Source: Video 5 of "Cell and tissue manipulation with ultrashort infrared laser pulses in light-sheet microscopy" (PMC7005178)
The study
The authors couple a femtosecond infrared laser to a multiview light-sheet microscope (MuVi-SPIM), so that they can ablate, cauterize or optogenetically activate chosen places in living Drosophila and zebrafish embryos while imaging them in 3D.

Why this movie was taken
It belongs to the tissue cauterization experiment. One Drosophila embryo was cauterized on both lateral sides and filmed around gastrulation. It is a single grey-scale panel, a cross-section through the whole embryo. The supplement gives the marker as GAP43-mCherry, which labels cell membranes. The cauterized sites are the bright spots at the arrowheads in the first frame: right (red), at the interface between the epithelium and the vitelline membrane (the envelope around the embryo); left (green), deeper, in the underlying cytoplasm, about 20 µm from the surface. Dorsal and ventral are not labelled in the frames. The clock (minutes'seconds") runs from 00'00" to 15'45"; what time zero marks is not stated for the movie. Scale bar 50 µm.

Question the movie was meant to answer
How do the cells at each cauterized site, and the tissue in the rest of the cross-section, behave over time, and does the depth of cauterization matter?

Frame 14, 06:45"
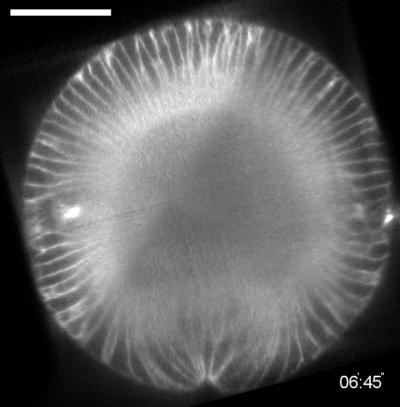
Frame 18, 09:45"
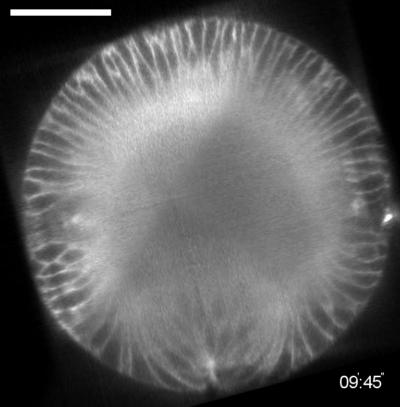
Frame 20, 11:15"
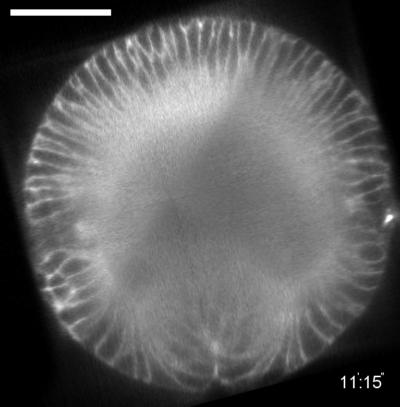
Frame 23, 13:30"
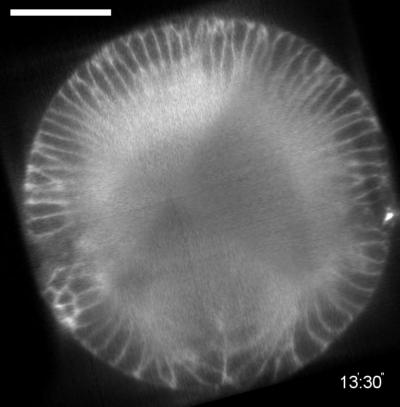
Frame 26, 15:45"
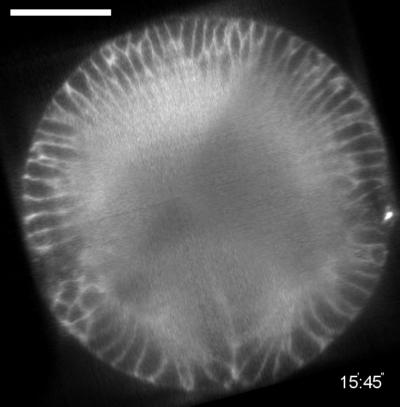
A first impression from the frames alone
The free flank keeps sliding at nearly the same pace after the main internalisation. Seen: after 12:45 the seam is long and the mesoderm is mostly inside, and stretched cells on the held flank stop after 13:30. The burn patch and its neighbours nevertheless keep advancing ventrally, and the midline moves with them. Inference: if mesodermal invagination were the only motor, movement on both flanks should slow together. Persistence on one side suggests release of tension stored in the held flank, active ventral movement of ectoderm, or continuing traction on the inner seam. These possibilities make different predictions.

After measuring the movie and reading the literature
Unpinned embryo side keeps sliding, then slows
In one fly embryo with one side pinned to its shell, the unpinned side kept sliding toward the belly after the pinned side had stopped, but lost about 30% of its speed in the last 1.5 minutes; continued sliding after the furrow closes was already published in 2015.

In this embryo one flank is pinned to the shell by a surface burn; the other carries a deeper burn that does not anchor it. The first reader said the free flank keeps sliding at nearly the same pace after the mesoderm is mostly inside, and inferred that mesodermal invagination may not be the only motor.

Two tests the inference needs are missing. Nobody cut the held ectoderm, and the inner tip of the seam is lost after about frame 23, so free-flank speed cannot be set against seam depth. The tip was still moving inward at frames 20-22, so even the premise is approximate.

The sliding is real: 11 of 11 free-flank columns move ventrally in all four late intervals, at three depths. The pace is nearly held until 14:15 (10-11 of 11 columns within 20%), but in the last two intervals only 2 of 11 are, and all 11 are slower, to about 0.7 of the earlier level. Meanwhile the held ventral flank falls to zero within noise (4 of 4 columns), and the seam continues toward it at about 2.2 µm/min. The burn stays fixed, so drift does not explain this.

Video 4 is the same embryo, so it is not a repeat. Free tissue still moves in 24 of 24 patches to 18 min. It slows in 23 of 24 against 13:30-15:45 but in only 12 of 24 against 9:45-13:30, and its held strip slows without stopping. The persistence carries over; the exact time of slowing and the full stop do not.

Total convergence halves at the end of Video 5, and the free flank at 20-80° is stretched, as if led from its ventral end. I therefore favour ordinary convergence toward the furrow with one side tethered. Against it, the two sides do not fade in proportion: the held side drops earlier and fully. Ectodermal drive and stored tension remain open, and I put my explanation at about even odds.

The source paper gives the asymmetry and mesoderm shift in words and plots no speeds. Rauzi and colleagues in 2015 already reported that lateral cells continue ventrally after the furrow is fully internalised, offered an independent mechanism or stored elastic stress, showed lateral movement without a furrow, and showed the midline shift after one-sided cauterisation. What is left is the timing of the split between free and held sides in a single embryo: real, overstated as 'same pace', and in its main point already known.

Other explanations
1. Active ectoderm drive independent of mesoderm (about 25% as main cause). For: one-sided persistence; PMC4846315 snail twist result. Against: late slowing; stretch graded toward ventral. Not tested here.
2. Release of tension stored in the held flank (about 15%). For: the seam approaches static held cells; slightly negative held speed, -0.7 in the last interval. Against: that recoil is about the noise level (4 of 4 columns within 0.56 over the last two intervals). No cut.
3. Germband-extension convergence (about 7%). For: AP stretch 2.3-2.6 %/min beside the midline late in Video 4, where DV strain is sometimes negative. Against: 0.5-0.9 %/min in the more lateral rows from about 14 min, and DV stretching at 20-80° in Video 5.
4. Plane drift or rotation (about 3%). Against: fixed burn; fitted outline centre moves under 3 px; same direction in the Video 4 surface map. For: AP flow of about 1-2 px/min carries cells through the section; Video 4's own burn row is noisy (SD 0.97, up to 2.6 px/min at 14.6 min).
5. Aliasing: peak column speeds (about 3.4° per frame) exceed half the 4-5° membrane spacing. Neighbour smoothing was used and membranes followed by eye through frames 19-26 agree.

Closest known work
PMC4846315 (Rauzi 2015, opened), nearest. Same: lateral cells keep moving ventrally after the furrow is completely internalised, with the same two explanations (mechanism independent of mesoderm, or stored elastic stress); unilateral cauterisation shifts the midline to the fixed side; left plus right displacement stays constant, also with one side fixed. Differs: its persistence statement is not about the free flank of a pinned embryo. I read its text, not Supplementary Fig. 7 or its movies. Left as new: only the timing of the free/held split, in one embryo.
PMC9081377 (Guo 2022, opened): ectoderm movement and invagination accelerate together; late one-sided persistence not found in the passages read.
PMC11081494 (Lye 2024, opened): mesoderm pulls the germband orthogonally; DV tension may remain after invagination is complete.

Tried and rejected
First velocity run was capped at 5.25 µm/min, which made a false flat plateau; replaced. A check was a script error. Ellipse fit used only as a drift check. Burn-brightness comparison failed because the Video 4 window missed the burn. Seam depth not measurable after about frame 23, so convergence was used instead; it contains the free speed and is not an independent test. My earlier statement that both sides slow at the same time was too strong and is narrowed after a check.

